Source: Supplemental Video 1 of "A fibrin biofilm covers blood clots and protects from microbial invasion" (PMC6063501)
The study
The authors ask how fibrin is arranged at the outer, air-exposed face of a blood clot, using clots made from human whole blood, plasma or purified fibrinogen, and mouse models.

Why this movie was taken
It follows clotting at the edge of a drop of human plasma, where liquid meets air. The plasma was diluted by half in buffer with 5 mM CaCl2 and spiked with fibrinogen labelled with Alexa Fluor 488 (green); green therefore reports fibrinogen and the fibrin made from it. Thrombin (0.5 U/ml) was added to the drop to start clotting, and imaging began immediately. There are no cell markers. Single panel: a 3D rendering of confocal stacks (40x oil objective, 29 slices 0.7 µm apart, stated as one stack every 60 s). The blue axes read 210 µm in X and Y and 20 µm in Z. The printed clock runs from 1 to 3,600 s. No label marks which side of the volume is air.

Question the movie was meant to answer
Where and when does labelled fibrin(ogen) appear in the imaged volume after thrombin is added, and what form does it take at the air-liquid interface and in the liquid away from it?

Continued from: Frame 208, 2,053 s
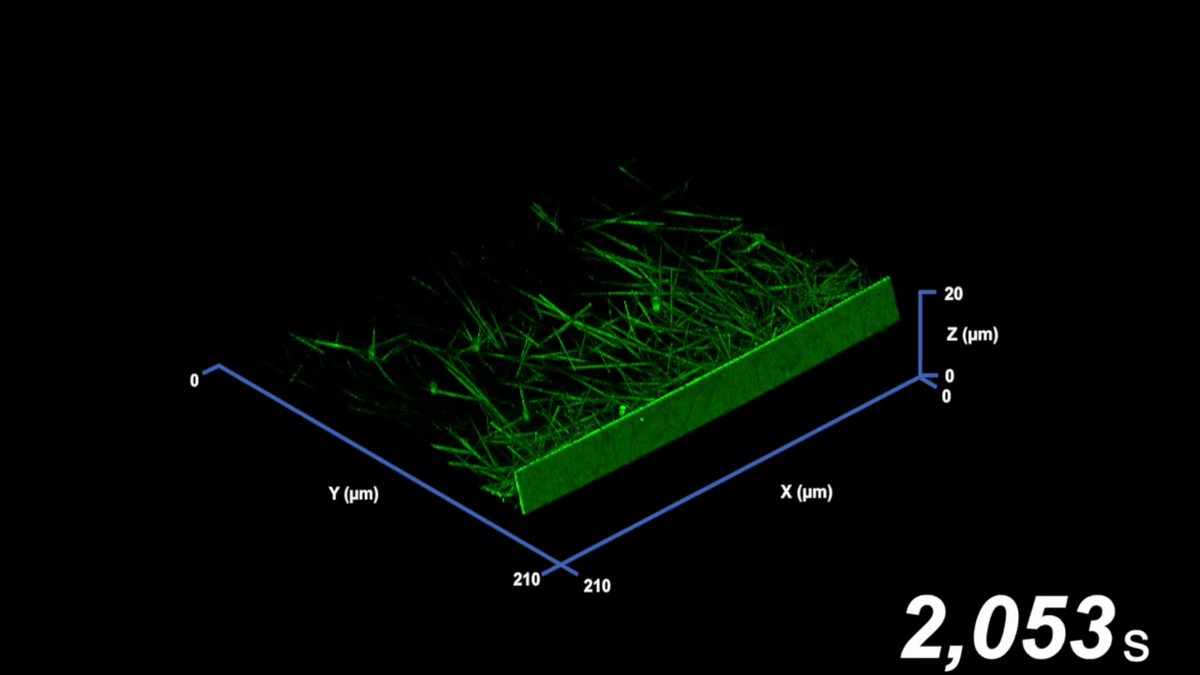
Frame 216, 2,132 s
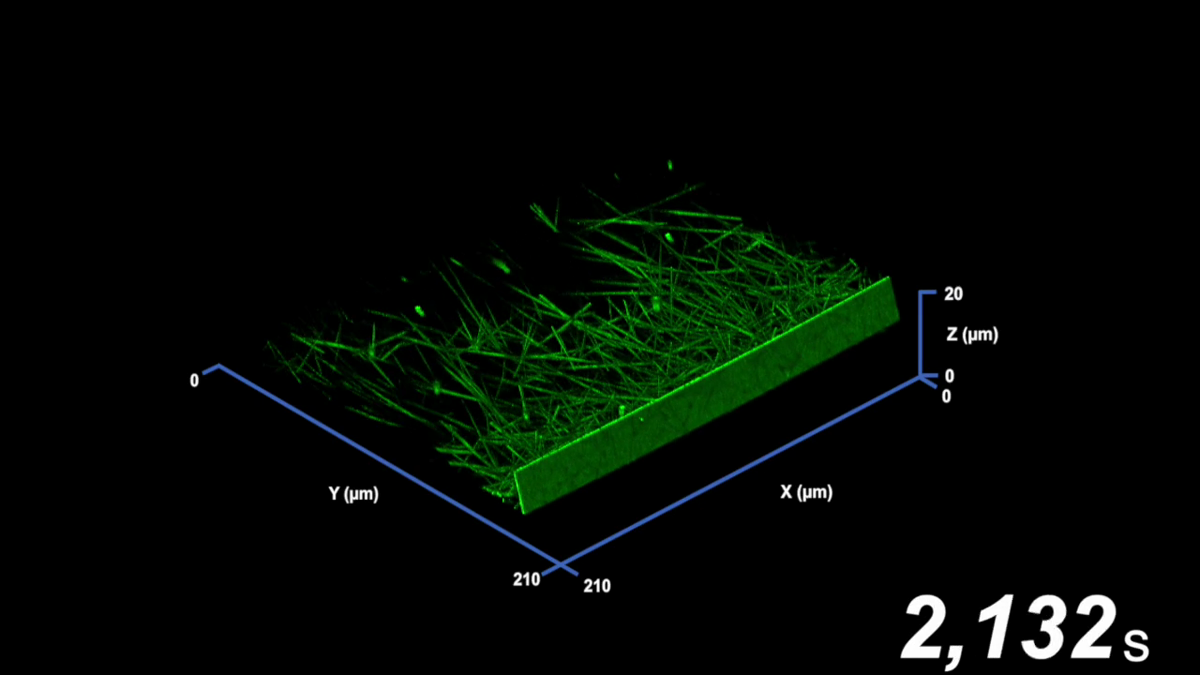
The deep liquid around the star is now joining the fixed mesh, the outcome that the last note left open. In steps by 2,063 s and 2,132 s, the starred hub and its main arms keep their places while fibres around it become more numerous. The fork and long fibres on the other side of the drop also hold, and the space between the crossings and the film fills further. Thrombin is probably still supplying monomers, and a held scaffold lets them extend and thicken fibres in place.

Setting remains uneven. A streak at the deepest margin is gone by 2,063 s. A clump seen near there from 2,063 s is still in place after the next update, so it may have been caught by strands too fine to see. Yet new clumps appear by 2,132 s, two of them in sparsely fibred gaps, so aggregates probably still drift through open channels. The film is essentially unchanged.

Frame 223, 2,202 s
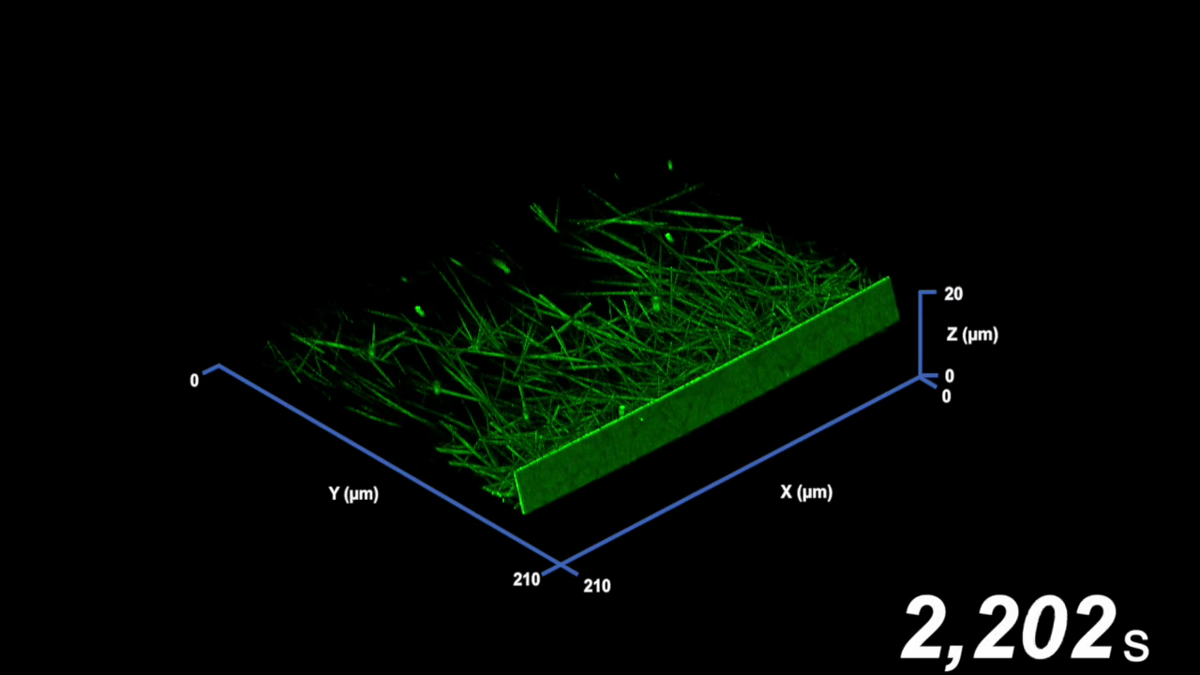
The clot shows no visible change over these 70 s, and again this says little about whether fibrin assembly has slowed. The film, the crossings, the starred hub and even the clumps in the sparsely fibred gaps are unchanged. Those clumps had only just appeared by 2,132 s, so the display is most likely repeating that stack, as it did up to 2,053 s. Their stillness is therefore not evidence that the mesh has caught them or that the deep channels have closed.

Polymerisation is probably continuing unseen, with monomers and protofibrils joining the held scaffold. The next changed view should show whether the new clumps stay put. If they do, strands too fine to see may already span the gaps; if they vanish, liquid still flows through them.

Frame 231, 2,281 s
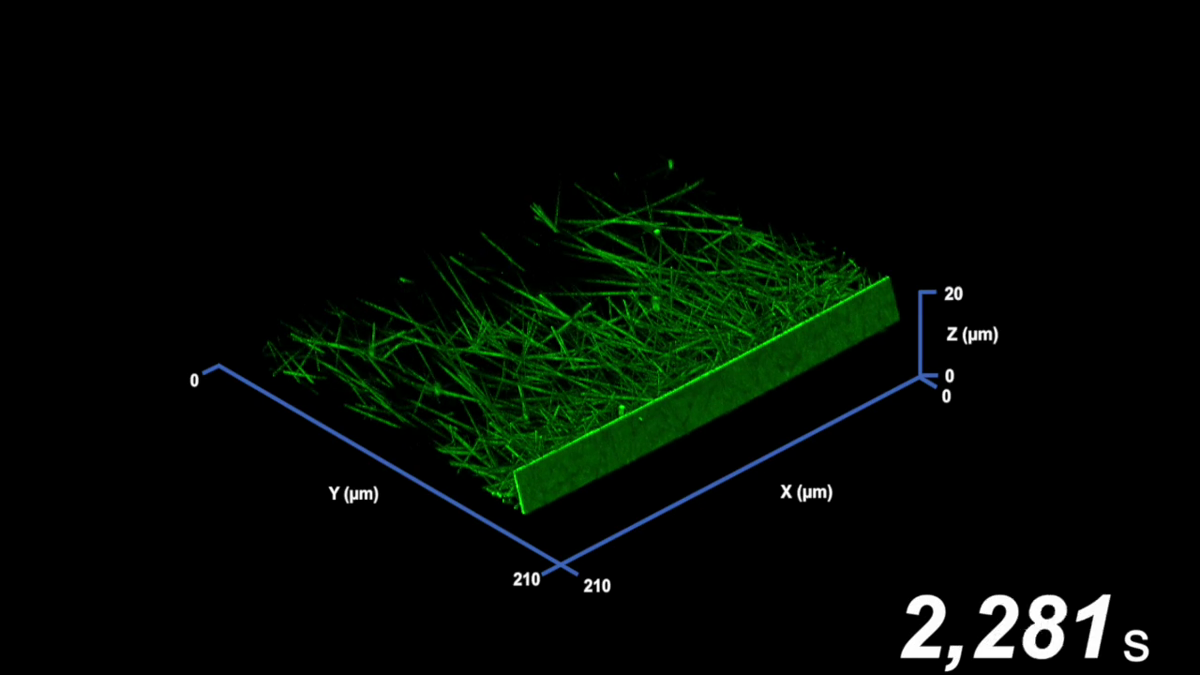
The remaining deep channels are filling with fibrin, yet liquid still moves through them, which answers the question left by the last note. The view updates by 2,212 s, when the clumps in the sparsely fibred gaps have gone from their places and others appear. At least one of these newcomers is gone in turn by 2,281 s, so the mesh had not yet closed there.

By 2,281 s, longer fibres reach into the deep margin between the star and the fork, and the star's surroundings fill further while its hub holds. These fibres probably lengthened by adding monomers and protofibrils, though some may have drifted in and lodged.

Capture is also spreading: a clump among the fibres beyond mid-drop, seen by 2,212 s, keeps its place through the next update, and the clump at the deepest margin stays put. The film is unchanged, so visible growth remains in the interior.

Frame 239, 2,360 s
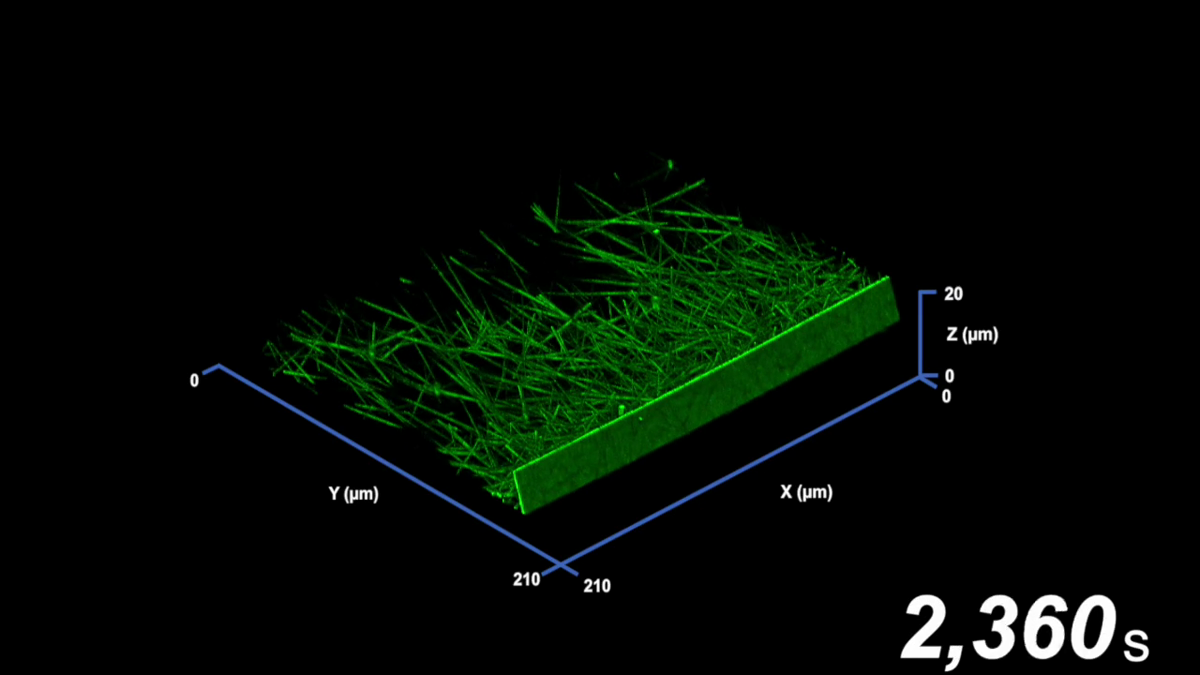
The interior scaffold is now mainly thickening and filling in where it stands, and the deep liquid looks more firmly held than before. For most of the interval the view repeats the 2,281 s stack. When it updates, late in the interval, the starred hub, the fork and the long fibres at the deep margin keep their places, while many fibres brighten and new ones appear between them, especially between the star and the film. Monomers and protofibrils are probably joining fibres already fixed in the mesh.

The deep clumps hold too, including one in the gap between the star and the fork. At the deepest margin, a faint strand now seems to reach the clump that has stayed put since 2,063 s, which supports the guess that fine fibrin had caught it. One update cannot prove that all flow has stopped, and the dark gaps could still carry liquid. The film does not visibly change.

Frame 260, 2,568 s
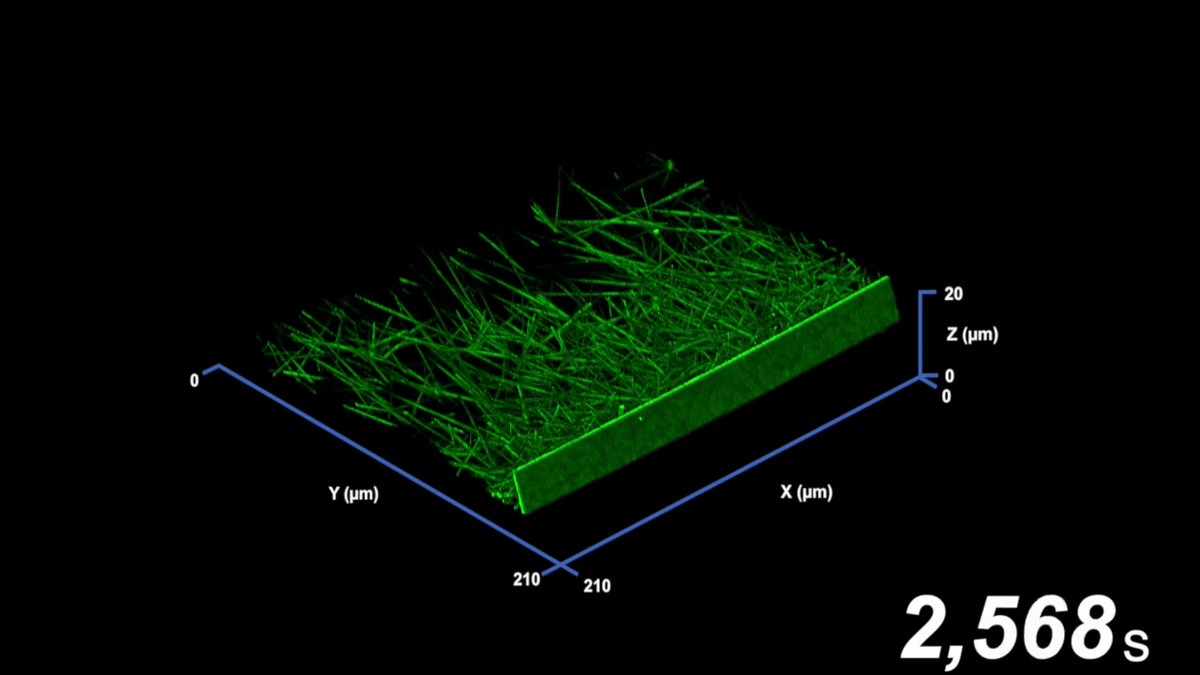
The fibrin scaffold now looks fixed across most of the imaged liquid, and the clot is growing mainly by adding strands within it. The starred hub, the fork and the long deep fibres keep their places throughout, while fibres between them and the film become more crowded. This supports the last note's reading that the deep liquid is firmly held. Monomers and protofibrils are probably still joining and branching from anchored fibres, and factor XIIIa may be crosslinking them unseen.

At the deepest margin, additional faint fibres extend around the long-held clump, strengthening the case that fibrin had caught it. The clumps near the fork and in the gap beside the star also stay put, so fine strands probably span spaces that look empty. Those dark gaps have narrowed but not closed, and fluid could still seep through them.

The film remains continuous and distinct from the open mesh attached behind it, but it is not quite static. Its upper rim edges inward by a few tenths of a micrometre while its base stays put, part of a slow lean under way since about 1,700 s, and its outer face dims by a few per cent. Evaporation or settling of the gel could tilt it, and bleaching could explain the dimming. Fine, branching streaks show on the face, so its texture is no longer perfectly smooth.

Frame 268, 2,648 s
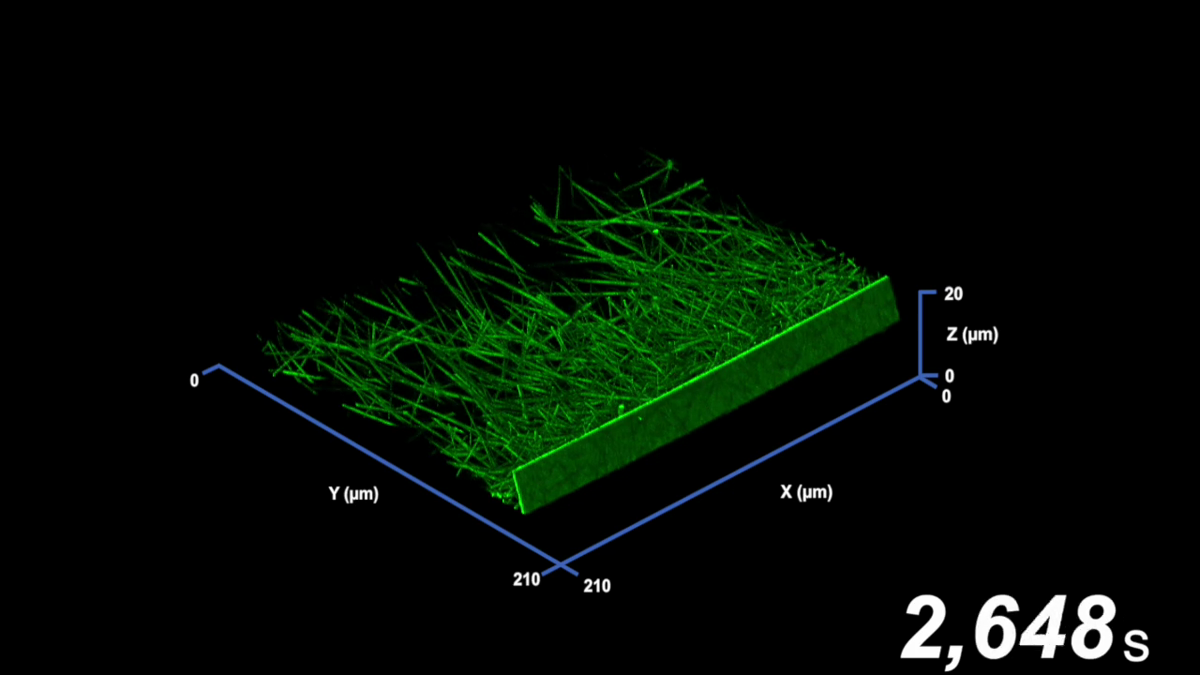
The fibrin scaffold is holding its shape through the deep liquid and still growing at much the same pace. The view updates once, early in these 80 s. At that update the whole interior gains about as much labelled fibrin as in the steps before it, including the deeper, sparser zone, so growth has not paused. The gain is spread thinly over many fibres and is easy to miss by eye. Monomers and protofibrils are probably thickening existing strands below what this rendering resolves, as well as adding new ones.

The starred hub, the fork, the long deep fibres and the clumps in the gaps all keep their places through this real update. That is better evidence of a gel than the unchanged views at 2,053 s and 2,202 s. Factor XIIIa may be crosslinking fibres without changing the label.

The film remains continuous. The gaps between deep fibres stay open, so the interior is still a porous mesh.

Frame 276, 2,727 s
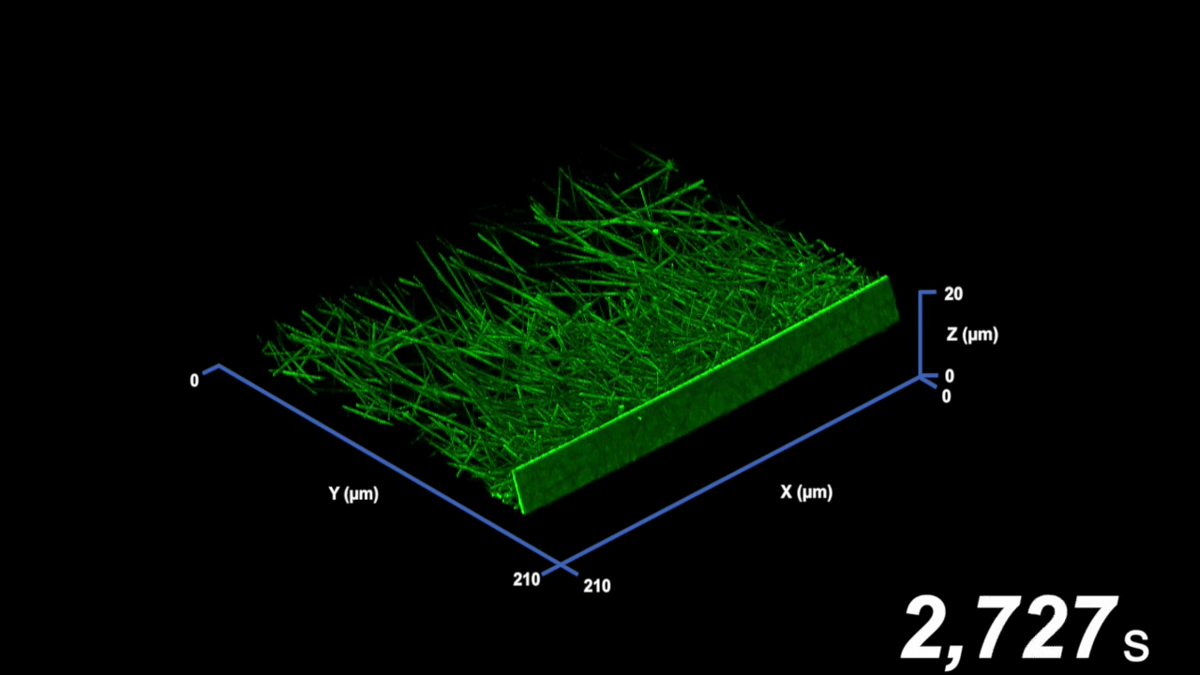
The anchored fibrin mesh keeps gaining material at a steady pace, so enough fibrin monomer or protofibril remains to extend and thicken fibres in place. By 2,727 s the space between the film and mid-drop is slightly more crowded with overlapping strands, and faint fibres at the deepest margin reach a little farther from the long-held clump. Each of the two updates in this interval adds about as much labelled fibrin as the earlier ones, which gives no sign that the soluble pool is nearly spent. Some strands may instead have been present already and only now become bright enough to see.

The main deep fibres and the clumps in the gaps keep their places through this change, as expected of a set gel. The larger deep gaps stay open, so the mesh probably remains permeable to fluid. The film is still a continuous sheet with the fibre network behind it, though its rim continues to lean inward very slowly.

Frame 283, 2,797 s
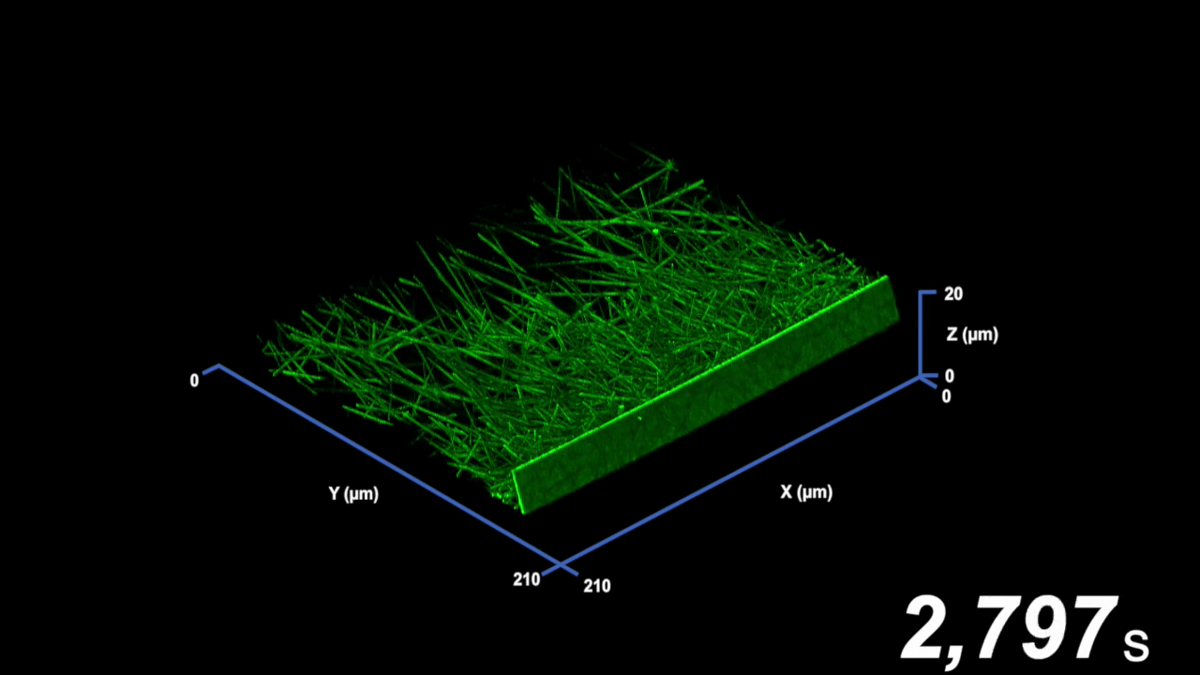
The clot shows no visible change over these 70 s: the film, the starred hub, the long deep fibres and even the faintest strands around the long-held clump look the same as at 2,727 s. Because the mesh had still been gaining strands just before, the display is most likely repeating that stack, so this stillness neither shows that fibrin assembly has ended nor adds to the evidence that the interior is gelled. That case still rests on the earlier updates, in which fibres and clumps kept their places while new strands appeared around them.

Underneath, remaining monomers and protofibrils are probably still joining anchored fibres, and factor XIIIa may be crosslinking them without changing the label. If the next changed view adds few strands, slowing through loss of soluble fibrinogen becomes more likely; further crowding would mean that the pool still supplies growth.

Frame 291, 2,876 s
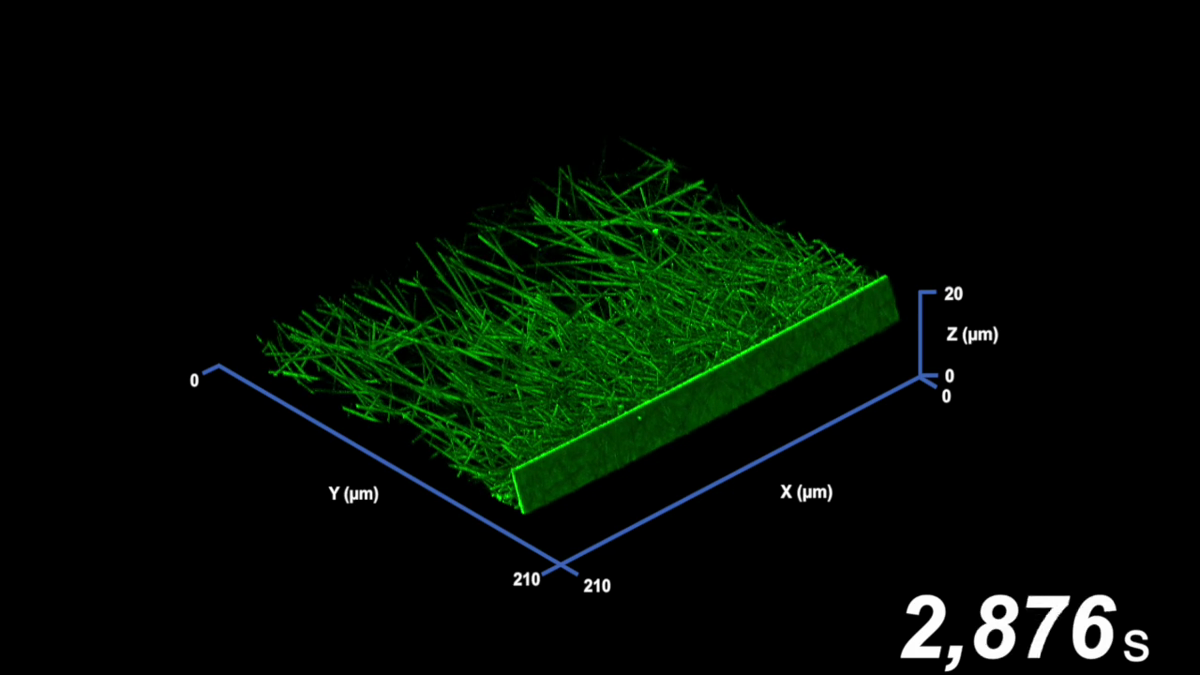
The fixed fibrin mesh is still taking up protein, so the test set at 2,797 s comes out in favour of a soluble pool that still supplies growth, at nearly the earlier pace. By 2,876 s the interior between the film and the deep fibres is more crowded. Faint strands appear or brighten along the deepest margin, including in dark gaps between the long fibres and beyond the long-held clump. Monomers and protofibrils are probably thickening strands that were already there but too dim to see, as well as adding new ones; this rendering cannot separate the two.

The main deep fibres, that clump and the one in the gap beside the star keep their places, so the addition happens within a gel that is already set. The gaps are getting narrower but remain, and small solutes could probably still diffuse through them to feed assembly. The film gains nothing visible: it is continuous but faintly mottled with branching streaks, slightly dimmer, and its rim leans inward by a fraction of a micrometre. Its visible build-up finished long before the interior's.

